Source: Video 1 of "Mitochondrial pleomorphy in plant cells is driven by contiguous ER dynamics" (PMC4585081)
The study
The authors film mitochondria in living Arabidopsis thaliana seedlings and ask how their shape and size vary with light, sugar and oxygen supply, and whether the neighbouring endoplasmic reticulum is involved.

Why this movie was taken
It belongs to the experiments on mitochondrial form under limited oxygen. Stable transgenic seedlings express mito-mEosFP, a mitochondria-targeted fluorescent protein that is green until violet light converts it to red. Seedlings were immersed in water on a slide to limit oxygen, and selected mitochondria were photo-converted. Green marks non-converted mitochondria and red marks converted ones; an intermediate yellow-orange means both forms are present together. The paper collected chlorophyll autofluorescence as a further channel in green tissues, but does not identify the large whitish-magenta bodies here. Single-panel confocal time-lapse; the ER is not labelled. The methods give 3.79 s between successive images; no clock is printed, and the total is given only as several minutes. Scale bar 5 µm.

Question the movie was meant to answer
How do differently coloured mitochondria behave towards one another over time, in shape, position and colour?

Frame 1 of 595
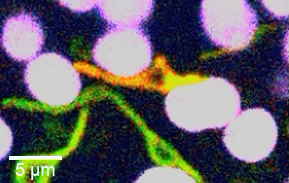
Plant mitochondria are usually separate bodies around a micrometre long that move along actin, meet, fuse and divide. Fusion joins their membranes and lets matrix contents mix, while fission restores separate organelles. In these submerged seedling cells, with oxygen supply limited, mitochondria are instead drawn out into long tubules: the mostly non-converted one bends for roughly 20 µm across the field, and another with much converted mEosFP stretches for over 10 µm. Reduced division, or fusion outpacing division, could produce this form, but a single frame cannot separate them.

The tubules thread between large bodies about 5 µm across, probably chloroplasts seen by chlorophyll autofluorescence, and press closely against several. Some tubules widen locally around a dim centre, perhaps a loop or a flattened region curving around cytoplasm.

Because photo-conversion is irreversible, mEosFP works as a content tag: fusion should blend the two forms along a shared matrix, whereas mere contact should leave them distinct. The converted mitochondrion already contains both forms, apparently with a larger non-converted share where it meets a chloroplast. That could be incomplete mixing after fusion, partial conversion, or two overlapping mitochondria; both signals are near the display's maximum there, so a thicker, brighter end could also exaggerate the difference. The strongly converted and mostly non-converted tubules lie close together but remain distinct, so no exchange between them is evident yet. A faint, mostly non-converted patch also lies beside the converted tubule's far tip, probably a small mitochondrion partly out of focus.

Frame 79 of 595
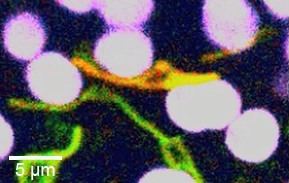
The mitochondria touch and change shape without visibly blending their contents. The non-converted arm first reaches the bend of the long tubule and stays against it for several seconds, then pulls back by about 2 µm, mostly within roughly 8 s, leaving a rounded free end. The contact may therefore have been transient docking without fusion, although a branch that separated, or a tip leaving the focal plane, is possible.

The mixed-content end of the converted structure first shortens slightly, then extends over 1 µm further along the chloroplast. Actin-based pulling probably drives such movements, but actin is unlabelled. Its boundary with the strongly converted part stays sharp. Soluble mEosFP should spread through an open shared matrix, so this persistence weakens my earlier incomplete-mixing idea and favours two abutting or overlapping mitochondria, or a matrix barrier, unless the boundary mainly marks a change in thickness.

The long non-converted tubule thins and its free end draws back by somewhat under 1 µm, while its dim-centred widening persists and shifts, suggesting a stable loop or flattened region. Thinning could mean stretching or a focus change; no division is evident there.

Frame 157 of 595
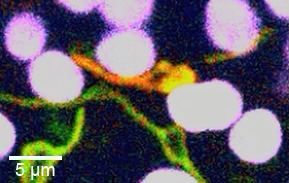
The mitochondria keep remodelling by extension and retraction, still without clear content exchange. The mixed-content end pulls back nearly 3 µm along the chloroplast, over half of it within about 8 s and the rest slowly, reversing its earlier extension. It thickens into a rounded lobe as it shortens, as expected if much the same matrix volume is redistributed, perhaps after a tether or actin-based pull is released. The lobe now lies tightly against the strongly converted part, with an orange fringe, yet the two still differ. That favours separate, abutting mitochondria, although overlap, slight mixing, or just the fall in brightness at the edge of a very bright lobe could produce the fringe.

The retracted non-converted arm regrows nearly 2 µm, with one brief setback, until its tip almost meets the long tubule again, and its base arches around a dim centre. Repeated approach fits probing or track-guided movement; fusion is not evident.

The long tubule's free end extends out of view. Its widening opens into a larger dim centre bordered by two thin arms, strengthening the loop interpretation, although a thin flattened sheet remains possible.

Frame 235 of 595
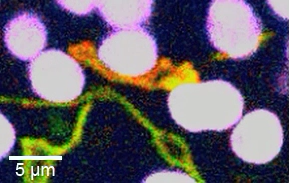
The converted mitochondrion appears to pass matrix into a small neighbour at its far end, wedged between two chloroplasts. The faint, mostly non-converted patch beyond its tapered tip becomes strongly converted within about 15 to 20 s, keeping roughly its position and rounded outline, while the neighbouring stretch of strand thins and loses more than a third of its converted signal. The patch thus becomes a bulb with a dim centre that later partly fills. Fusion followed by outflow of matrix is the simplest reading, and would be the first exchange of the movie; the tip swelling or moving into focus behind the patch remains possible.

The non-converted arm completes its renewed approach: after two brief retractions, its tip joins the bend of the long tubule with no visible gap, then stays at or just short of it. Fusion is possible, but because both carry mostly non-converted mEosFP, colour cannot easily report mixing. The arm also stays brighter than the tubule, so docking or overlap remains equally plausible.

At the other end, the mixed-content lobe flattens and its converted fringe broadens, blurring the boundary. Shifting overlap or slow mixing could do this, but the non-converted form has also begun to fade across the field, including in the unconnected arm, so blurring alone is weak evidence for mixing. The long tubule's dim-centred widening persists as an outlined loop, so it is probably a stable form rather than a fission step.

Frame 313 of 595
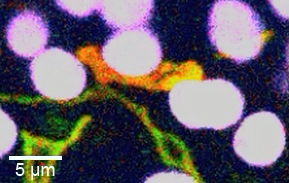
The non-converted arm lets go of the long tubule. Its tip loses contact early, hovers close by, then shortens in a faster late phase, ending nearly 1.5 µm back as a blunt free end. A clean withdrawal that leaves the tubule unbroken makes the fusion I allowed last time less likely, and docking without lasting membrane merger more so; a brief fusion followed by fission cannot be excluded.

The converted mitochondrion now probes the same bend. Its neck, between two chloroplasts, puts out a short projection that reaches or nearly reaches the tubule, then broadens and later points toward it again. The tubule there stays mostly non-converted, so close approach brings no detectable matrix exchange. The bulb beyond the neck fills in, probably as matrix redistributes or the bulb shifts in focus.

At the other end, a narrow dim cleft separates part of the converted strand from the mixed-content lobe. Their persistent difference again favours abutting or overlapping mitochondria over slow mixing. The long tubule's loop persists.

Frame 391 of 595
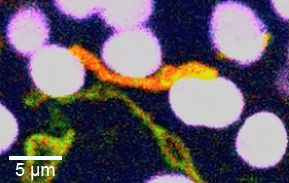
Several mitochondria now pull in their free ends without breaking. The long non-converted tubule's left end, which had run out of view, comes back into view and recedes over 2 µm, quickly at first, then almost stopping with a swollen tip against a chloroplast. Loss of a tether or actin-based pull would let the matrix collect there. The non-converted arm first swings away, then shortens by about 2 µm into a thick stub, while its base curls into a more complete loop. A faint patch between arm and tubule is probably an out-of-focus mitochondrion, so it is not evidence of a bridge.

The converted mitochondrion instead straightens: its bulb and the projection toward the bend are absorbed into a slimmer tubule, and the bend stays mostly non-converted, so their approach left no detectable exchange.

The mixed-content lobe extends more than 1 µm along its chloroplast. The cleft closes and converted signal spreads along its outer side, blurring the boundary again. Either mixing or realigned, overlapping tubules could explain this; the remaining mixed-content tip argues against complete blending.

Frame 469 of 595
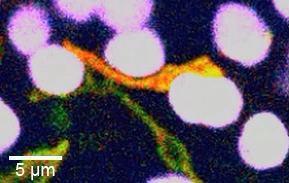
The mitochondria keep changing form while staying continuous. The non-converted arm's basal loop narrows, then its dim centre disappears, leaving a broad, tapered body. The loop may have collapsed or tilted, or a flattened sheet may have turned. Its tip creeps out about 1 µm, then drops back over 2 µm late on, as if a tether or pull were suddenly lost. The faint patch stays put, supporting a separate out-of-focus mitochondrion.

The mixed-content tip slides about 2.5 µm along its chloroplast, then retracts over 1.5 µm as that end fans out into a wedge. Strongly yellow-orange signal narrows to a strip beside the chloroplast under more converted material. Gradual mixing is possible, but stacked mitochondria would look similar, and the residual strip argues against full blending. Loss of the non-converted signal contributes too: it has faded in the isolated arm and the long tubule as well, as expected from bleaching under repeated blue excitation, which in earlier work faded unconverted EosFP without converting it [PMC2557004].

The long tubule's bend spreads faintly up the chloroplast's side until it meets or overlaps the converted strand. Both stay distinct, so contact again brings no detectable exchange. The tubule's own loop persists.

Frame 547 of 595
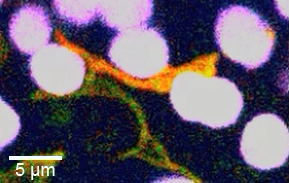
The long tubule now bends and branches instead of dividing. Its loop moves about 2 µm sideways, bowing the stretch above it, while one corner sharpens and sends out a thin side branch. The branch lengthens, shortens to a stub, then regrows to over 2 µm. A local pull, perhaps actin-based, could draw membrane out from the loop. The dim centre ends small and poorly defined, so calling the loop stable was too strong: it can remodel into a branch point.

The mixed-content wedge also looks pulled at a corner, which reaches or nearly reaches the next chloroplast and then eases back, while its base withdraws almost 1 µm. Its yellow-orange strip shrinks to a small patch and the wedge looks more uniform. This is not good evidence of matrix mixing: the non-converted form has faded in both the wedge and the strand, and the brightest part of the wedge still carries about as much more of it, relative to the strand, as at the start.

The converted strand's opposite tip extends by up to about 1 µm, then eases back slightly. The long tubule's bend stays against this strand yet remains much less converted, so contact still brings no clear exchange.

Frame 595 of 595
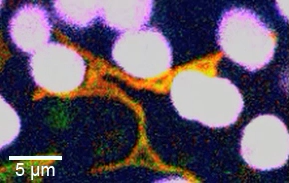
The converted strand and the long tubule now fuse, the first clear matrix exchange between them. Converted mEosFP appears within a single 3.8 s imaging step where the two had been lying against each other beside the chloroplast, nearly doubling there, colours the bend and its left end over the following images, and reaches the branch point and the arms beyond within roughly 20 to 40 s. Meanwhile the strand's upper-left part loses about a third of its total signal but hardly changes its converted share, so matrix seems to drain from it into the tubule more than the tubule's matrix flows in. This ordered spread from the contact site is hard to explain by overlap, and conversion does not pass between proteins. Prolonged contact therefore preceded detectable mixing, so docking and membrane fusion look like separable steps.

Mixing is graded: the wedge remains brighter and more yellow-orange, perhaps because narrow tubules slow diffusion. A dim gap persists between the two bodies beyond their junction.

The long tubule's side branch grows over 2 µm further as its loop closes into a three-way junction. The faint patch and what remains in view of the non-converted arm show no matching jump. Fading of the non-converted form shifts the whole field slowly, so it cannot explain this sudden, local rise.

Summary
Mitochondria in these submerged cells form long tubules that extend, retract and remodel between probable chloroplasts, and the matrix tag mito-mEosFP reports when their contents join. By frame 157, a mixed-content end had shortened by nearly 3 µm into a lobe against the converted strand. Between about 163 and 190, a faint non-converted patch at the strand's far tip became strongly converted as the adjoining strand dimmed, a probable first fusion. A non-converted arm repeatedly approached the long, mostly non-converted tubule, joining it around frames 211 to 235 and withdrawing by 313 without breaking it. The converted strand probed the same bend by 313; by 469 the bend touched or overlapped it, still without clear exchange. Between 547 and 553, one imaging step, converted protein entered the tubule at the contact site, then spread along it, indicating fusion, while the tubule's loop became a three-way junction. No clear fission was seen; in another movie of the study, after light returned, a tubule breaks at thin necks and its pieces shorten. Each image is held for six frames, so the file holds 100 images and, at 3.79 s each, lasts about 6.3 minutes, matching "several minutes". One movie without a control cannot attribute the shapes to low oxygen.

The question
Differently coloured mitochondria approach, touch and separate many times while changing length and outline, and usually keep their own colours. Colour is shared only when they appear to fuse: by frame 595 the long tubule has become orange outward from its contact with the converted strand, whose upper end dims by about a third, while the non-converted arm and patch show no such jump. Frames 157, 313 and 469 show closeness without clear exchange; 547 to 595 shows mixing. The movie answers this clearly for that pair, and probably for the small patch at the strand's tip. The wedge is not a clear case, because the non-converted form faded slowly in every mitochondrion, including the unconnected arm. The arm and tubule were too alike in colour to test, and membrane merger itself is not resolved.

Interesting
First, contact between strand and tubule preceded detectable mixing by about 50 s or more, whereas mixing, once begun, filled most of the tubule within about 40 s. Docking and fusion may be separate steps, or the early contact may have been overlap in depth. I am moderately confident of the delay; fast three-dimensional imaging with separate outer-membrane and matrix markers could test it.

Second, a dim-centred loop in the tubule sharpened at a corner, grew a side branch and became a three-way junction. Local pulling could turn loops into branches. The shape change is clear, its cause speculative. Labelling actin, microtubules and ER, then disrupting each filament system, would test it, while three-dimensional imaging would separate loops from flattened sheets.

Third, the mixed-content end differed from the adjoining converted strand throughout: both lost non-converted signal in proportion, so their relative difference ended about where it began. Abutting or overlapping mitochondria, a restricted matrix connection, or a thicker end near the display's maximum could explain this; my confidence in any one is low. Converting a small spot at one end at lower gain and tracking its spread, followed by correlative electron microscopy, could distinguish them.

